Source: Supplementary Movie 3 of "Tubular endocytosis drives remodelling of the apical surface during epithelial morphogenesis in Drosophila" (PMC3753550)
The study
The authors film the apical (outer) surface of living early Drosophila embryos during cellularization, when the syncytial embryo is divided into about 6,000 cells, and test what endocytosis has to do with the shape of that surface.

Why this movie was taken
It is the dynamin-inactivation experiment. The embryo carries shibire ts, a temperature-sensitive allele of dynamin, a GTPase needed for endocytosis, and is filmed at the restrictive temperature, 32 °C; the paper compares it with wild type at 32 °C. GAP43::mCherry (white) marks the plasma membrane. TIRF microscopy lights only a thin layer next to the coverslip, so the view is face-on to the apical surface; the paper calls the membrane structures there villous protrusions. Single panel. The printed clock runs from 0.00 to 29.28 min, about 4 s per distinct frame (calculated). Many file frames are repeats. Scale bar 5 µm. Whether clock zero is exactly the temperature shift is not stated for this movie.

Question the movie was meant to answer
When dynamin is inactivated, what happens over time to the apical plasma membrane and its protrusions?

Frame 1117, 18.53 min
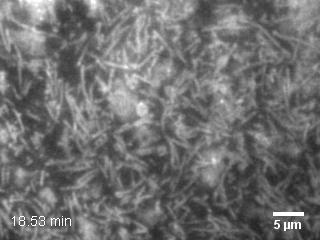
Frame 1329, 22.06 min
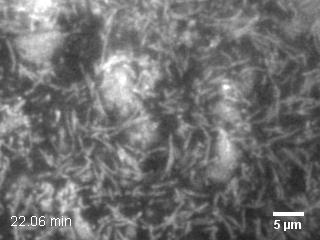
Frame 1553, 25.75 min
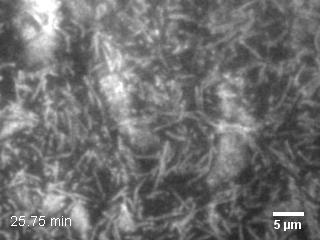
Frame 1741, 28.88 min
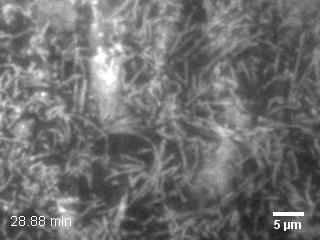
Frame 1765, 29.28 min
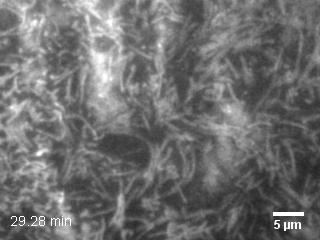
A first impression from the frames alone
A bright smooth patch inverts into a sharp-edged, empty oval gap rimmed by bent villi. Frames: the patch is bright near 26 min. At 26.74 min it is a dim disc inside a darker surround bounded by a curved strand, and at 27.59 min a dark oval. By 28.88-29.28 min it is a flatter, uniformly dark ellipse about 8-9 µm wide. Earlier gaps were ragged and held puncta or stubs; this one is smooth-edged and nearly empty for about two minutes. Inference: a disc shrinking inside a dark ring is what the contact footprint of a dome would do as it lifts off the coverslip, leaving a fluid pocket. Alternatives are a large membrane pit or vacuole that cannot be cut off when dynamin fails, or a droplet in the perivitelline space pushing villi aside. Flattening of the oval suggests it is being squeezed.

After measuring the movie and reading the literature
A cell surface loses contact, leaving dark gap
At one site in one fly embryo with failing dynamin, a smooth bright patch of cell surface faded in and out and left a dark pocket edged by villi, which is probably ordinary fluid between the cell and the eggshell, though height was never measured.

The deciding test, surface height at this spot, cannot be run on this movie, and wild type at 32 °C exists here only as stills. Everything below concerns one site in one embryo.

Late in the dynamin-inactivation movie a smooth bright patch gives way to a dark oval edged by curved villi. This is real. The patch falls from about 110-140 grey levels to about 70 and its texture from 15-25 to about 5, while the field median stays at 107-112. The oval is about 8-9 by 4-5 µm at 1711-1747 and remains to the end.

The original description needs correcting. The loss is not a single inversion: lit area drops to 0.9 µm² at frame 1630, returns to 7.8 at 1639, falls to 0.7 at 1651 and dimly returns to 7.9 at 1675; a later rise at 1702 overlaps a blur event. The spot does not measurably shrink. The oval is not empty, since villi enter it, and its edge passes a smoothness filter in only 7 of 23 frames. It is no darker than ordinary space between villi, and other gaps are as large. Stronger brightness losses occur elsewhere in the movie. A second gap followed frame by frame had no preceding disc.

The best account, at about 65%, is that a cell top lay close to the vitelline membrane, with villi displaced around it, and then moved out of the thin lit layer, leaving perivitelline fluid. The rim was in place before the disc vanished, and the disc dipped and returned in place. Movement in height is inferred, and a blur at frame 1648 falls exactly at the main loss. Focus change alone is less likely because neighbouring patches keep or gain brightness. Sideways movement remains possible. A vacuole or droplet is unlikely because villi enter.

The paper does not discuss the event in the passages read, but Fig. 1h shows this gap unlabelled. Fig. S2 reads dark TIRF regions as extracellular space, and Fig. S5b, another shibire embryo, shows a dye-filled lake about 5 µm across. Fig. 7b shows no endocytic vacuoles at 32 °C. Changing perivitelline spacing during cellularization is published.

No dynamin link can be claimed. Rimmed gaps pass the filter in 97 of 590 shibire frames and 54 of 527 wild-type frames, with unequal sampling and unmatched temperature. What is left as new is a short description of one cell surface fading in and out before a gap.

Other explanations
1. Focus, tilt or illumination change, ~15%. For: blur at 1648 and 1696. Against: field median flat, neighbouring patch stays ~158-194, patch at right rises ~76 to ~84, gap outlasts the blur. A small local tilt of the surface would merge with the main account.
2. Sideways movement of membrane or villi exposing an existing space, ~14%. For: disc centre wanders several px, outline changes, another gap formed with no disc. Against: rim surrounds the disc before the loss.
3. Apical pit or unsevered vacuole, ~4%. Against: villi enter; Fig. 7b reports no sec::GFP vacuoles or tubules in shibire at 32 °C. Not excluded by height.
4. Droplet or debris, ~2%. Against: villi cross it and a disc reappears within it.
Squeezing of the pocket: the outline flattens, but villi encroaching from below explain it as well; untested.

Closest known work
Nearest: PMC3753550 (source, opened): same movie; Fig. 1h displays the gap, Fig. S2 supplies the dark = extracellular reading. Left over as new: only the description that a disc faded in and out before the gap, at one site.
PMC6509404 (D'Angelo 2019, opened by passages): perivitelline spacing narrows in late wild-type cellularization and depends on cytoskeleton, discussed with microvillus loss; average spacing by confocal, not single-cell footprints, no dynamin.
PMC4359736 (Rikhy 2015, opened by passages): shibire at 32 °C in syncytial cycles; furrow and polarity defects, no contact or gaps in the passages read.
PMC12839969 and PMC8410080: abstracts seen in search only, not opened; syncytial stage.

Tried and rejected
Gaussian fit for a shrinking disc: noisy, no trend. Largest empty circle: gap not unusual. Smooth-rim filter: finds other gaps and passes this one in only 7 of 23 frames. Brightness-loss map: not an outlier. Second gap followed: no preceding disc. Movie 2 as control: too compressed. Periodic bouncing: dropped, too few events and blur overlap. Searches on contact, perivitelline gaps and TIRF footprints: no direct match.

